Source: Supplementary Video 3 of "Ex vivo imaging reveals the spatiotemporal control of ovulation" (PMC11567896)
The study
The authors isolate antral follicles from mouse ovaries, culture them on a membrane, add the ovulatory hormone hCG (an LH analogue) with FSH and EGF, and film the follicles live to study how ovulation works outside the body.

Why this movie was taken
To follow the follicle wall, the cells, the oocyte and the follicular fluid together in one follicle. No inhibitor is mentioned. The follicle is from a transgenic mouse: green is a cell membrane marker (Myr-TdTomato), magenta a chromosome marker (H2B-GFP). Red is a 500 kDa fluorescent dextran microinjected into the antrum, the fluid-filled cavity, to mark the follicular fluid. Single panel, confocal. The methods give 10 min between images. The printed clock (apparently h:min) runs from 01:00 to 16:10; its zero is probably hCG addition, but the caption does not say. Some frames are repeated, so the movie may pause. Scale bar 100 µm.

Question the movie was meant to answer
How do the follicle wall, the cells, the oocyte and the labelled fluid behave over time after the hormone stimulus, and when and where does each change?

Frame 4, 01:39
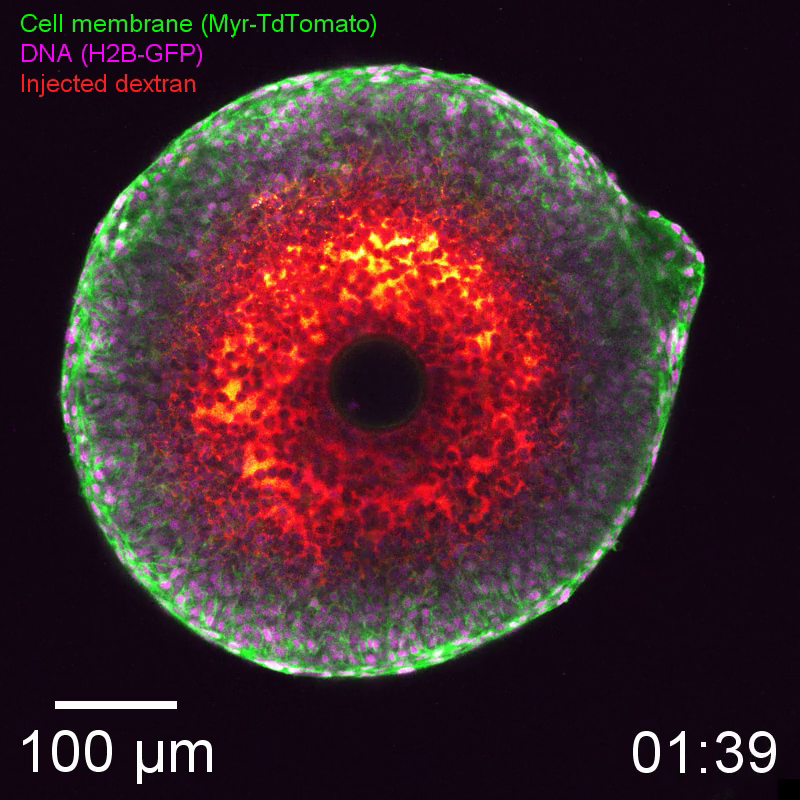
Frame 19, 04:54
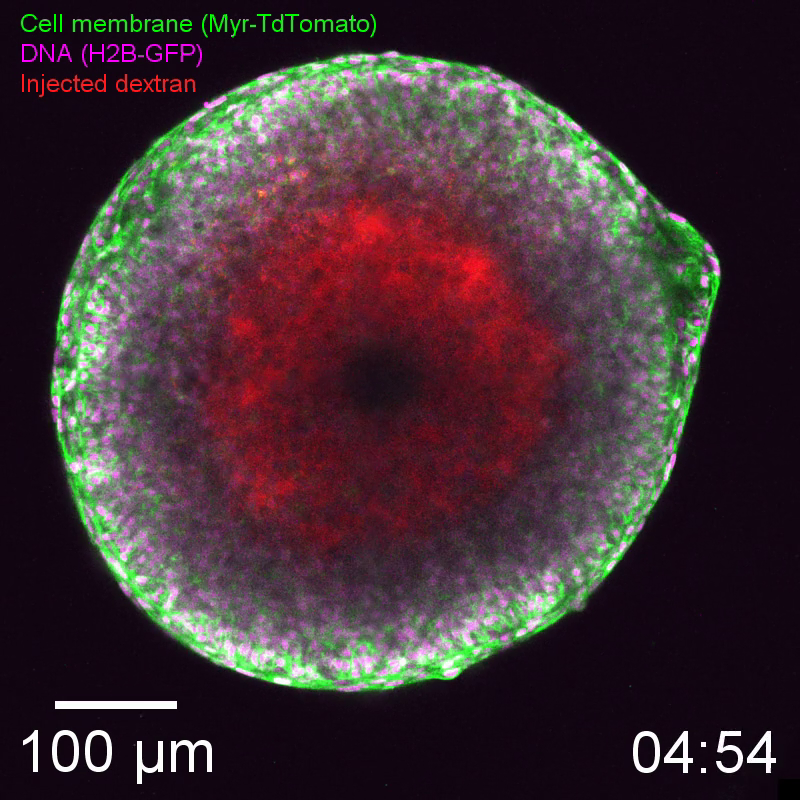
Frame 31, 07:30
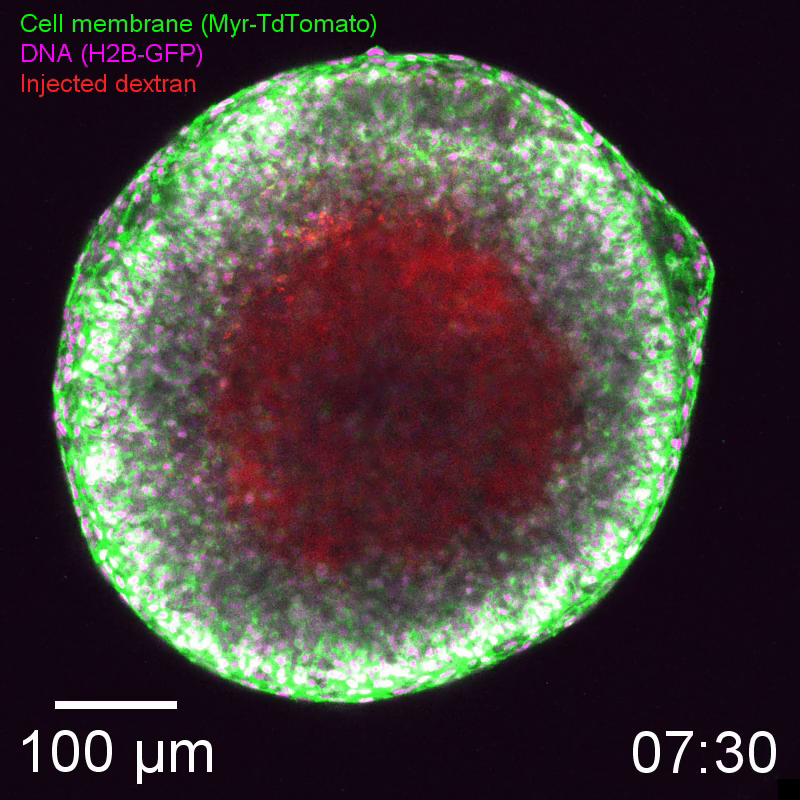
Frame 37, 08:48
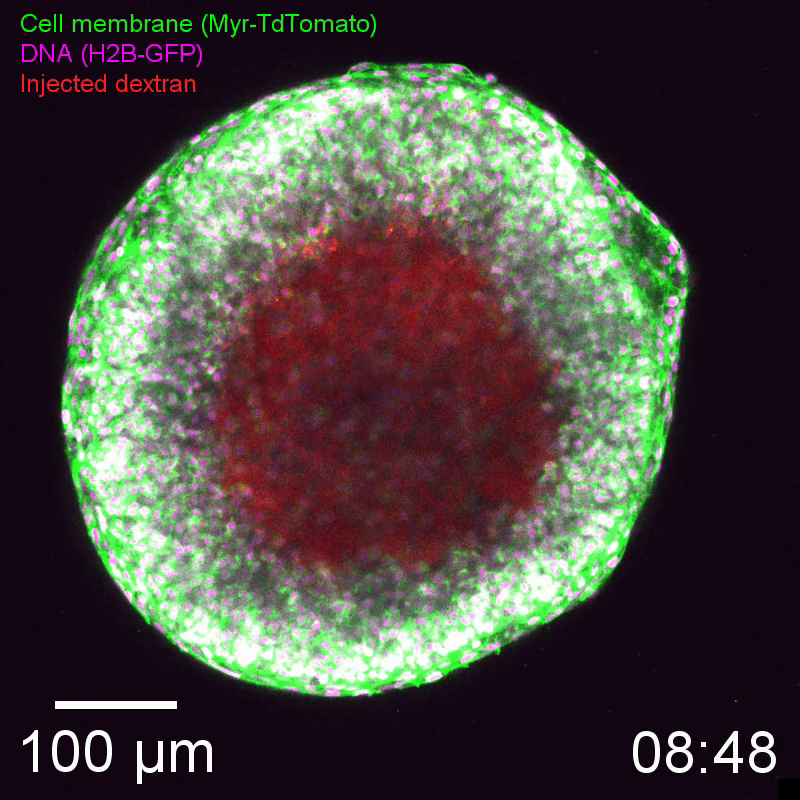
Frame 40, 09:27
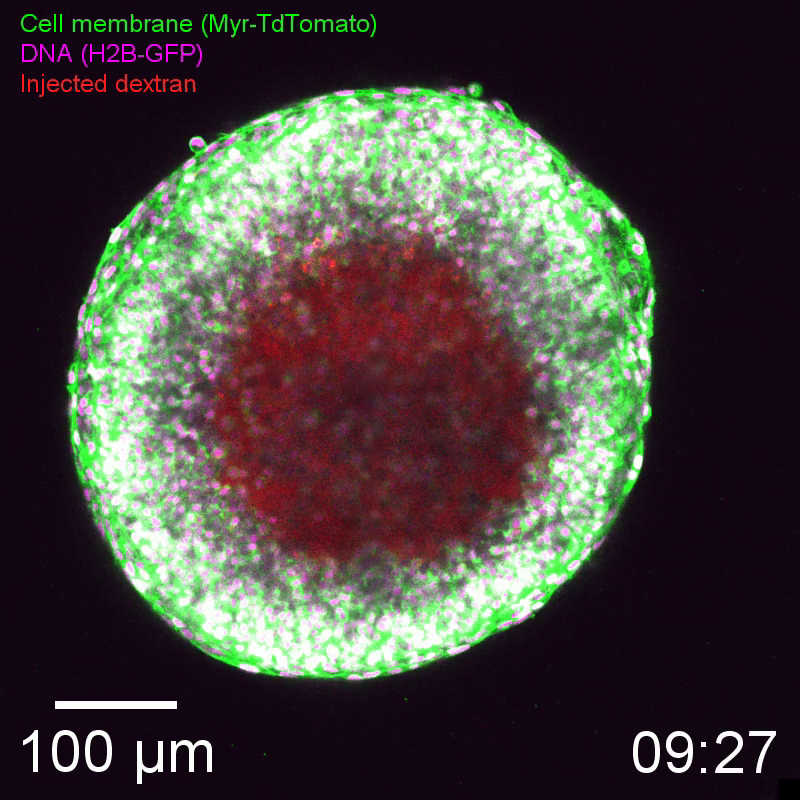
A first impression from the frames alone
Dextran-rich granulosa cells are confined to one sector that faces away from the future exit. Seen: punctate dextran lies along only one arc of the inner granulosa. It is faint at 01:39 to 02:31, with a single very bright dot in the same region at 03:10 to 04:02. It clusters around cells by 10:19 and persists to 16:10. The rest of the inner border shows far fewer spots, although the same fluid bathes it. The arc lies roughly opposite the rupture arc. Earlier notes cover the persistence but not the restriction to one sector or its position. Inference: this may be a locally endocytic granulosa domain, evidence that the follicle is polarised early, or the scar of the injection needle, where damaged cells took up dextran. If it is the needle track, injection could itself bias where the follicle opens.

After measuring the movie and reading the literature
One-sided dye spots, probably from the injection
For about two and a half hours, most spots of injected dye in the outer cell layer of this one follicle lie on one side, where the dye was already brighter at the start, but dye amount alone does not explain it, the injection point is unknown, and later the spots are found on other sides too.

What cannot be tested comes first. The needle entry point is unknown, there is one injected follicle and one view, and no other opened movie contains dextran. Cause, and any link to the rupture site, therefore stay open.

What is seen: between 04:54 and 07:30, 693 of 834 spot detections (repeated sightings of some 54-72 per frame) lie in a 120-degree sector at the upper left. The direction does not depend on threshold, and dextran-free movies give almost no such spots apart from drawn yellow marks. The sector is about 140 degrees from the exit: away from it, not exactly opposite.

'Confined' does not hold for the whole stated period. At 09:27 the sector has 18 of 57 spots and at 10:19 19 of 71, no more than its share of the circle, though the brightest clusters stay there. After the fluid has left, spots line the whole collapsed cavity with the largest counts on the exit half, and some expelled cells carry them. The oocyte fades from the plane in between, so a changed view may contribute.

The premise that the same fluid bathes the whole border is not supported. At 01:00 the cavity was about twice as bright on the spot side as at the lower right, and luminal dextran over frames 1-18 tracks later spots (rho 0.88 over 12 non-independent sectors). A faint dextran crescent under the outer wall appears from about 05:00 on roughly the same side only.

But dose does not explain everything, and I looked for this. Two outer sectors with equal mean dextran before the window (22.3 and 22.2) later had 20.2 and 2.25 spots per 10^4 um2, and the sector with few spots began with more dextran. Longer late exposure, damaged cells near the injection, or a real cell difference could each explain that. I judge an injection-related cause likeliest, at about 65-70%, with uneven delivery the largest part; a polarity-linked domain gets about 10%. That spots outlast the fluid is seen; endocytosis is inferred.

The nearest paper is the source itself. Its Fig. 5a shows the dots without comment, its Methods give no entry point in the passages read, and its own polarity evidence is a thinner theca at the future exit. SEMA7A staining shows granulosa can differ along the exit axis, but neither concerns dextran. What is left is a measured one-sided pattern in one follicle, chiefly a caution for dextran tracing.

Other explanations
1. Local damage or a needle path made cells on this side take up dextran (about 22%). For: fits the 9-fold difference at equal dose; spots and crescent share a side. Against: the arc spans about 100 deg and the crescent about 200 um, far wider than a needle; the crescent appears only about 05:00; no wound is seen at 01:00. Entry not recorded.
2. A granulosa sector with high uptake or retention, set by follicle polarity (about 12%). For: the same 9-fold difference; the paper finds a thinner theca at the future exit at 0.5 h. Against: no excess by count from 09:27; late spots on the exit half; expelled cells carry dots; n = 1.
3. Optics, tilt or plane (about 12%). For: the oocyte fades from the plane between about 04:00 and 09:27, so tissue or focus moved; the published strategy has 2 slices over 30 um and the movie shows one view. Collapse could bring other cells into view. Against: clipping is negligible in the window (eligible area at least 97% per sector in frame 26).
4. Other or mixed (about 9%).
That injection steers the rupture site is untested: one follicle, and not exactly opposite.

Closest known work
PMC11567896 (opened) is nearest: same follicle, dots visible in Fig. 5a, not discussed; dextran used only to show fluid rupture. Left over: the counts, the timing, and the mismatch between dose and spots, in one follicle.
PMC10628455 (opened, passages): SEMA7A is concentrated in apical granulosa of preovulatory mouse follicles and falls after hCG. Same: granulosa differs along the exit axis. Differs: a protein stain, apical rather than away from the exit, no uptake.
PMC12744267 (opened, passages): micropipettes inserted into the antrum of mouse follicles; authors say follicles remained viable and could ovulate. Differs: pressure probe, no tracer, no relation of puncture to rupture site in the passages read.
PMC13271095 (opened, keyword search): LH-receptor granulosa cells imaged live; no dextran passage returned.
Searches for granulosa dextran uptake gave no direct precedent, titles and abstracts only. Fluid-phase uptake of dextran by cells is established knowledge.

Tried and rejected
Dose-only explanation: tested and insufficient. A first outer-wall profile seemed to show dextran up to the surface at 60-120 deg; this came from my mask cutting off the follicle top. With a proper mask the outermost 2-12 um is empty in every sector and signal begins at 12-50 um. Sector counts from checks share the flaw and are replaced by; a check is kept only for clipping and a check for noise. Late centre was set by hand because expelled cells joined the mask. Bright yellow at the exit in frames 47-58 is fluid in the thin wall (Fig. 5a). 'Artefact' is a judgement on likelihood, not a demonstration.

